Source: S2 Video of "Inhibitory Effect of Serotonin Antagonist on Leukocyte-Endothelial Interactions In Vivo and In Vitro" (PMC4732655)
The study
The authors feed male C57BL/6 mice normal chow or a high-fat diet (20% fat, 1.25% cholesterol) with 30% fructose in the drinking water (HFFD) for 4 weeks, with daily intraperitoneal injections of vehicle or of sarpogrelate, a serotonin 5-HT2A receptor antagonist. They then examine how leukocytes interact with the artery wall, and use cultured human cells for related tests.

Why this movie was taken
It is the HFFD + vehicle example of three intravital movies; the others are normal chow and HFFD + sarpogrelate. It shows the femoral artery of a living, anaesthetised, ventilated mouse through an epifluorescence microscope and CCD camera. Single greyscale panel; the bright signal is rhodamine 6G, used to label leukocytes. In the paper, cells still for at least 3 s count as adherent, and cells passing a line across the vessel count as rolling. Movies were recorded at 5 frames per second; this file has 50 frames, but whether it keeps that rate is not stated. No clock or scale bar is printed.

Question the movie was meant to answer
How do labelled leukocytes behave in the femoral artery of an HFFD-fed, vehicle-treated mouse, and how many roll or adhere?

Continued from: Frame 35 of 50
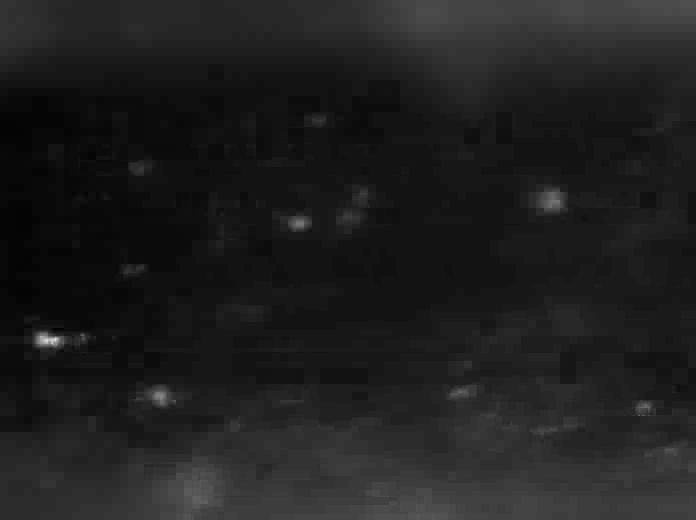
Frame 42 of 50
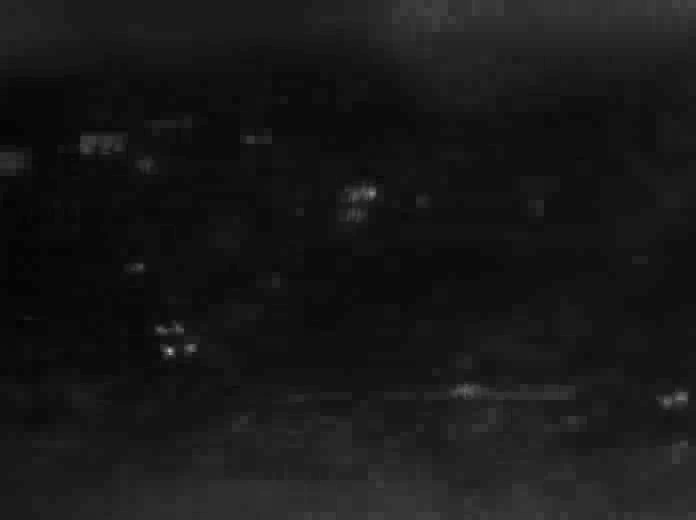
The wall now holds some leukocytes firmly while letting others go. The round and flattened cells have kept their sites since the first frame, about 8.2 s if the file kept 5 frames per second, so they count as adherent, probably through integrins. The arrested mid-lumen leukocyte has held for close to 5 s; it most likely reached its site by rolling, so rolling has become arrest there. A newcomer now creeps beside it.

The cell in the upper-wall lane goes on downstream, so the hold it had near the upper wall was reversible.

Two leukocytes roll nearly abreast in the lower mid-lumen. These, two cells near the upper wall and a large round cell farther downstream all take a much longer step in the same frame, some several cell widths, and then slow again. The adherent cells move by only about half a cell width, in the vessel's usual sway. A shared lurch fits a pulse of flow or a skipped frame better than chance failure of bonds in each cell. On the lower wall, a very bright arrival rolls briefly and vanishes as a long streak crosses the held cell without dislodging it. The streak may be that cell losing its selectin bonds, or another in free flow.

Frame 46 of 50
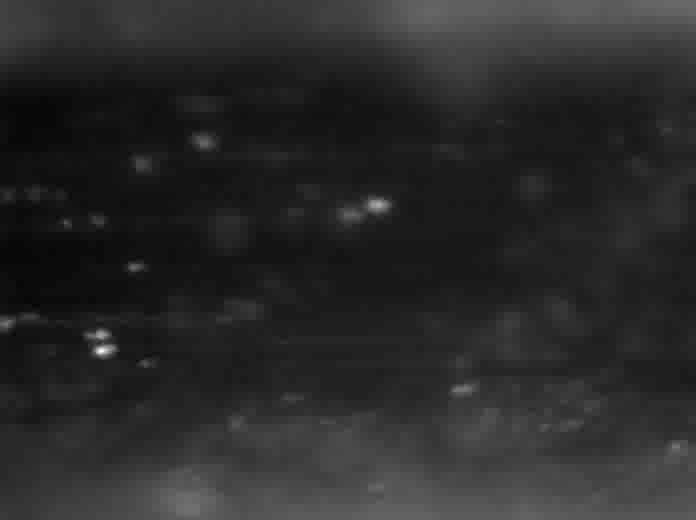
The wall is braking several leukocytes together while an earlier set stays anchored. The two lower mid-lumen cells stay abreast and shorten their steps from about one and a half cell widths to well under one. A bright cell arriving upstream of the arrested mid-lumen leukocyte creeps toward it, and another near the upper wall also slows. Shared slowing suggests a lull in pulsatile flow, though more selectin bonds could contribute; slightly longer final steps by the abreast pair and the bright arrival fit flow recovering.

Not every hold lasts. A bright leukocyte rolls along the lower wall, shortens its step, then vanishes while the held cell nearby stays visible, so its bonds probably failed. A small body in downstream mid-lumen lengthens its steps and ends doubled. The creeper newly beside the arrested mid-lumen cell is lost from its site.

The round and flattened cells hold at about 9 s at the recording rate, consistent with integrin arrest. Final brightening probably reveals other faint bodies.

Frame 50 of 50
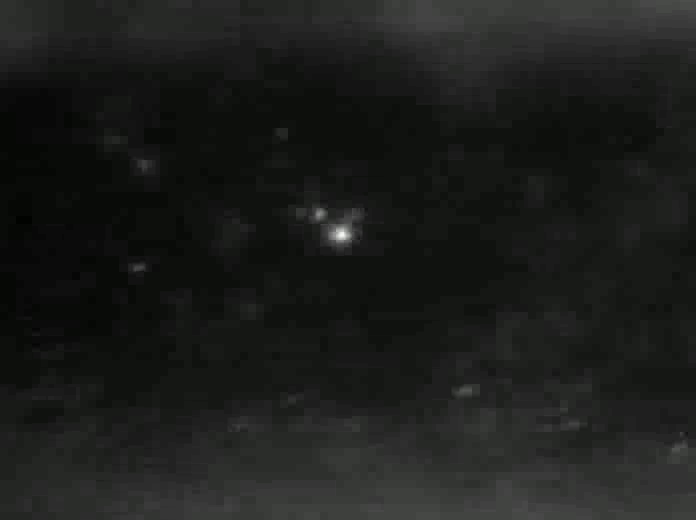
The rolling leukocytes mostly step farther again while the arrested ones stay put, which clearly separates the two states. The upper of the two abreast lower mid-lumen cells pulls ahead with lengthening steps, its partner moves somewhat faster than in the lull, and both are lost by the end, probably downstream. Near the upper wall, a cell barely moves at first, then steps on unevenly and is lost from its site. The bright arrival overlaps the arrested mid-lumen leukocyte and most likely passes it, with its largest step last, leaving a faint cell at the old site.

This supports my earlier reading of a lull followed by flow recovery, during which higher shear would shorten selectin bonds. A mouse heart beats several times per second and the vessel sways about every three frames, both too fast to follow this slower rise directly, so undersampled pulsation is possible; uneven frame timing also remains possible.

The round and flattened cells withstand it, reaching about 9.8 s at the recording rate, and the held lower-wall cell also stays, consistent with integrin anchorage. A very bright round leukocyte appears beside the arrested mid-lumen cell, its fate unresolved. Dimming prevents counting fainter losses.

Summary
This artery wall acts as an adhesive surface that slows leukocytes and sometimes holds them while blood keeps flowing. Times assume 5 frames per second. As known from other vessels, short-lived selectin bonds support rolling, and integrin bonds support arrest; in femoral arteries of fat-fed ApoE-deficient mice, blocking VCAM-1 removed most recruitment (PMC3591208).

Throughout the 9.8 s, leukocytes rolled in one direction at differing speeds. Some were braked abruptly: the upper-wall cell within two frames (by 0.8 s), one beside the lower-wall cluster at 1.4 s, and a mid-lumen cell that slowed from frame 11 and stopped by about 3.4 s (frame 18). Others sped up or were lost, probably including a very bright roller at 4.4 s. The round and flattened cells stayed at their sites from first frame to last. The upper-wall cell crept, slid faster from about 5.5 s, and probably rolled away. Rollers lurched together at 8 s, then slowed and mostly sped up again, while held cells stayed.

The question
Leukocytes clearly both roll and adhere in this artery. About 25 or more separable rolling tracks can be followed, as a rough count. Three cells meet the 3 s criterion: round and flattened (9.8 s) and the mid-lumen cell (about 6 s, with passing cells blurring its identity at times). Several lower-wall bodies also persist, but some may be labelled wall cells. The upper-wall cell is borderline, having crept about half a cell width in its first 3 s.

Exact numbers are not recoverable: the frame rate is uncertain, brightness fluctuates, frame blending doubles cells, and no counting line is shown. The normal-chow and sarpogrelate movies show almost no comparably bright bodies in the lumen (about 1 and 0 per frame, against 16 here), and no rolling file like this one. The difference agrees with diet-driven, 5-HT2A-dependent recruitment. Each is one mouse, with different focus and illumination, so it does not prove either. In earlier work, four weeks of high-fat diet alone raised recruitment in this artery (PMC4759545).

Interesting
1. Passing bodies repeatedly met the flattened cell (frames 13–26), and some paused for a few tenths of a second. A held leukocyte may catch others through PSGL-1 and L-selectin, or this endothelium may be stickier. I am moderately sure of the encounters, unsure of the cause. Blocking L-selectin, with P-selectin and VCAM-1 imaging, would separate these.

2. The upper-wall cell lies between rolling and arrest: braked at once, creeping for about 4 s, sliding faster, then most likely free. Very slow rolling could pass a 3 s stillness rule. I am sure of the creep, less of its identity after the jump at frame 33. Longer tracking with integrin blockade would test it.

3. Rollers changed speed together late on (frames 40–50), and the vessel swayed about every 2.9 frames, near 1.7 times per second at 5 frames per second. That rate would suit mechanical ventilation, or could be aliased heartbeat. Flow or breathing may modulate bond lifetime. I am fairly sure of the sway and the shared lurch, less of the cause, since uneven frame timing could mimic the lurch. Faster imaging synchronised to ECG and ventilation would test this; a platelet-specific label would also identify the smallest bodies.

